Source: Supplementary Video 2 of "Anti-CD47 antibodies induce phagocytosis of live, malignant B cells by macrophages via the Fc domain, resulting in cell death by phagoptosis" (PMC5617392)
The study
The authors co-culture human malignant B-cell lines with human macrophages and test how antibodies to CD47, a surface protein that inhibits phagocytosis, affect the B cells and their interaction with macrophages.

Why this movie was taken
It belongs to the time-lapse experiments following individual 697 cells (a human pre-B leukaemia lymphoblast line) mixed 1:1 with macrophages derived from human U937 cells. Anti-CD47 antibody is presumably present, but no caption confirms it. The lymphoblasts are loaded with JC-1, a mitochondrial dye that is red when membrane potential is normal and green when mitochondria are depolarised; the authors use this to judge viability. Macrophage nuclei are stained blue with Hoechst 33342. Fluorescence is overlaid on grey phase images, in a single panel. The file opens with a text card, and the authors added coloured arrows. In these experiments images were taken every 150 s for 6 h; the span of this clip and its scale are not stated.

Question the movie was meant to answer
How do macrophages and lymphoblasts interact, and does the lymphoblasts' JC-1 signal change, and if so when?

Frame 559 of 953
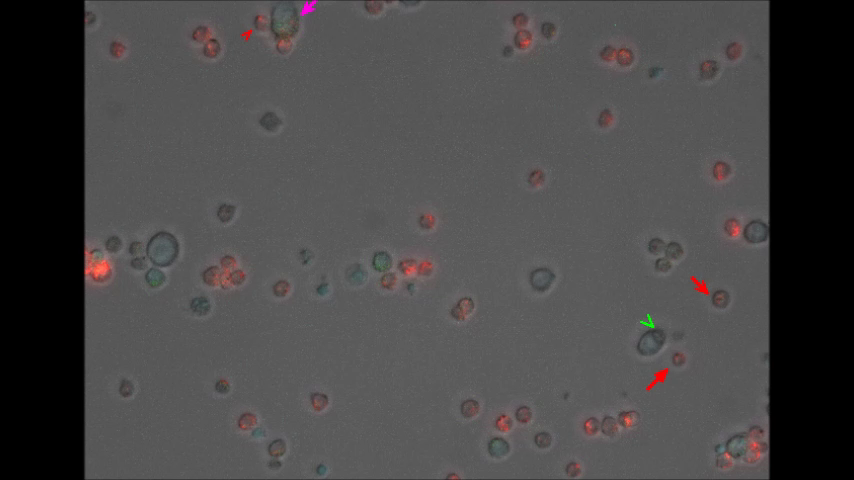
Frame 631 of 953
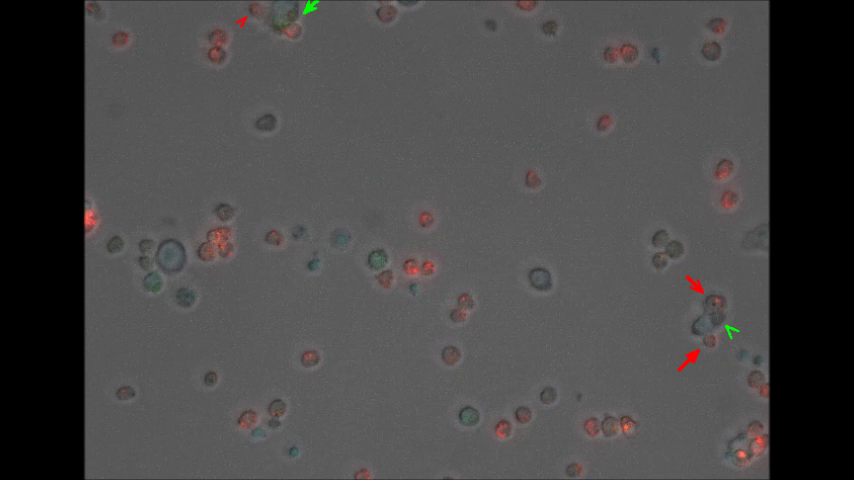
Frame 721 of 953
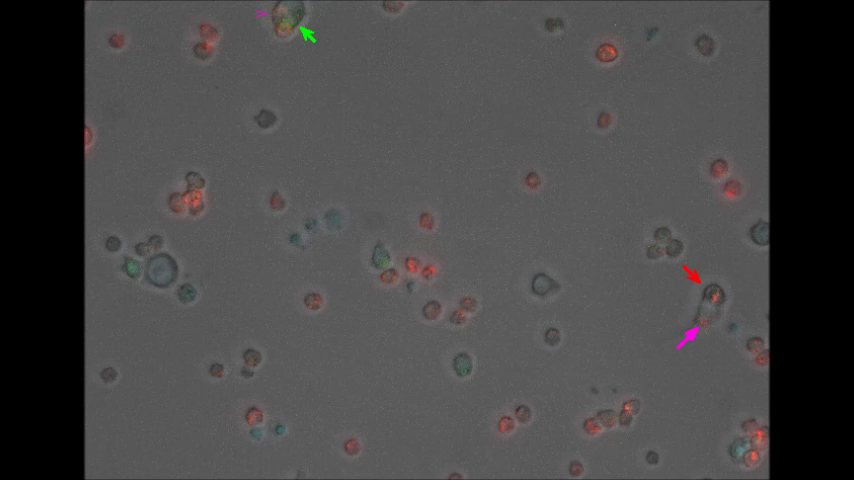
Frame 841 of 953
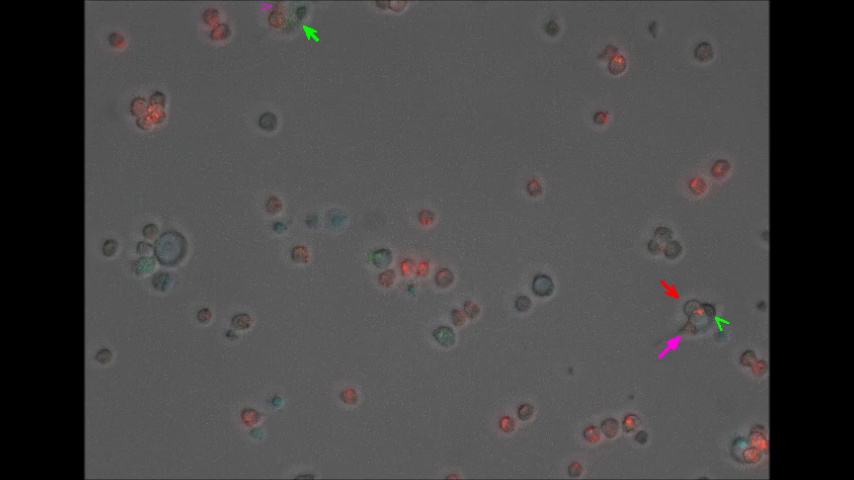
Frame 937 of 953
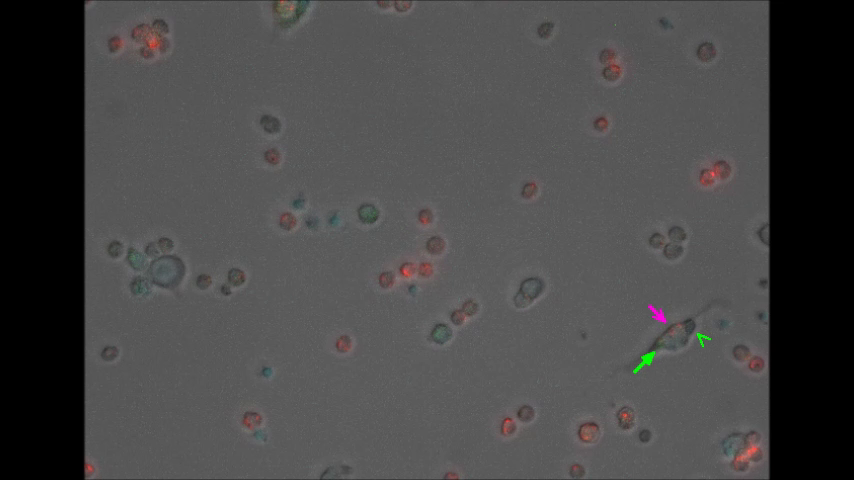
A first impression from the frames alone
Enclosed lymphoblasts keep mitochondrial potential for many minutes, and two meals in one macrophage are out of phase. The lower lymphoblast loses its outline by 721 with JC-1 aggregate specks persisting; monomer signal and the authors' code change come only by about 910, roughly 26 to 27 min later at the stated cadence. In the top macrophage, the thick arrow goes from the phagocytosis code (by 509) to the death code (by 631), a lag of about 17 min or less. The upper lymphoblast, covered later, still has weak aggregates at the end. A lag of tens of minutes fits a step after cup closure, such as phagosome acidification or attack on the target membrane, better than a lethal hit at contact. Different stages inside one macrophage suggest that each phagosome runs its own clock. The lag is an inference from very few events, and the code changes are the authors' judgement.

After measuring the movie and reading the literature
Swallowed leukaemia cells lose mitochondrial signal after ~30 minutes
In five followed cases, leukaemia cells swallowed by macrophages were marked dead 17.5 to 40 minutes after being marked swallowed, and cells swallowed at different times by one macrophage were at different stages; the source paper already states the half-hour delay and pictures two such out-of-step cells.

The question was whether a lymphoblast swallowed by a macrophage stays alive inside it for a while, and whether two swallowed cells in one macrophage die on separate schedules. The cause of death cannot be tested here: there is no pH reporter, maturation block, membrane marker or antibody-free movie.

The main movie is 48 images, each held for 18 file frames. The companion has the same hold, and four of its stills match Figure 3A by eye, giving 2.5 min per image there; for the main clip this is inferred.

Ten arrowed meals were coded before death. Both code changes are visible for five, with delays of 17.5, 27.5, 30, 27.5 and 40 min. Two started before the clip and three never reach the death code in view.

The lower right lymphoblast is the clearest case in the main movie. Red aggregates outlast its outline but fade gradually, with bright pixels gone by k37, and green jumps from 14 to 81 pixels at k45, while a free pair nearby stays equally red. The upper lymphoblast is covered, bulges out again, and loses its bright pixels once marked swallowed; some red remains when the clip ends 7.5 min later. That leaves open a late closure followed by faster damage.

Several results weaken the case. In the top macrophage green appears before the target is marked swallowed, so its 17.5 min is unreliable. In the companion movie free cells also fade in red, though the detected ones do not turn green, and one target's measurement overlaps its green neighbour.

One companion macrophage takes meals at k6 and k18, coded dead at k18 and k29. Different stages inside one macrophage are thus mostly explained by different entry times. This is one pair.

The source paper already reports the result: potential was lost about 30 min after engulfment, citing these videos. Figure 3A shows ratios of 2.2, 1.9 and 0.5 at 0, 22.5 and 32.5 min and a second, still-red cell in the same macrophage. Re-emergence is reported too. Blocking uptake spares lymphoblasts (Figure 4), which supports death by phagocytosis but not a particular step. In fly testis, acidification precedes death of engulfed live germ cells, and serial antibody-driven meals are known.

The observation is real, in five timed meals across two movies, and not new. The claim that each phagosome runs its own clock rests on one pair and is what ordinary maturation would give.

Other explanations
1. Closure is late and death follows quickly (0.2). For: upper target covered at k35-k39, protruding at k40-k42, and losing bright pixels once coded swallowed at k44. Against: lower target loses its outline by k34-k35, ten stills before green. Not resolvable without a membrane marker.

2. Bleaching, focus or display (0.1). For: whole-field red falls by nearly half in main (partly cells leaving view); free-cell red-minus-green falls 39 to 14 in other1. Against: free pair flat in main; free cells in other1 stay non-green while targets turn green.

3. Green reflects dye leakage, digestion or overlap with blue macrophage signal, not depolarisation itself (0.25). For: green diffuse in the top macrophage before the code; red fades first. Against: other1 green targets stay compact and round.

4. Lethal hit at contact with slow read-out (0.1). For: no independent death marker; 4 stills of lower-target contact are short. Against: the upper target keeps red through about 14 stills of contact and partial cover, k30-k43, and Figure 4 shows free cells stay about 90% viable when uptake is blocked.

5. Macrophage-wide switch kills all meals together (0.05). Against: first and second meals are coded dead 11 stills apart in one macrophage.

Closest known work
PMC5617392 (source, opened): nearest; same lag and same staggered pair. Left as new: only the comparison of delays between successive meals, from 1 pair.

PMC9205596 (opened by keyword): fly cyst cells engulf live germ progenitors, acidify them before DNA fragmentation; lamp1 knockdown blocks death, not engulfment. Differs: no antibody, hours, no mitochondrial read-out.

PMC4622648 (opened by keyword): one macrophage engulfs five Daudi cells in 15 min with daratumumab. Differs: target death not timed in passages read.

PMC5048169 (opened by keyword): Kupffer cells engulf B cells within minutes of rituximab. Differs: death timing not in passages read.

PMC13111440 (opened by keyword): Fc and complement uptake kinetics with a pH dye. Differs: population curves.

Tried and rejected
- File frames as time points: only 48 stills exist.
- Bleaching as the sole cause: rejected for the lower target by a flat free pair; only partly excluded in other1, where free-cell red fades.
- Bottom-right group as a bystander control: drifts through the fixed window, not used.
- Top-macrophage lag as a clean event: green precedes the target's engulfment code.
- First green-arrowed cell of main: coded dead from frame 91, before engulfment.
- Upper target's red at k31-k32 (2,710 and 1,406) dips and recovers; I put this down to hand-placed centres, unproved.
- My earlier statement that the supplement is only a title page was wrong.

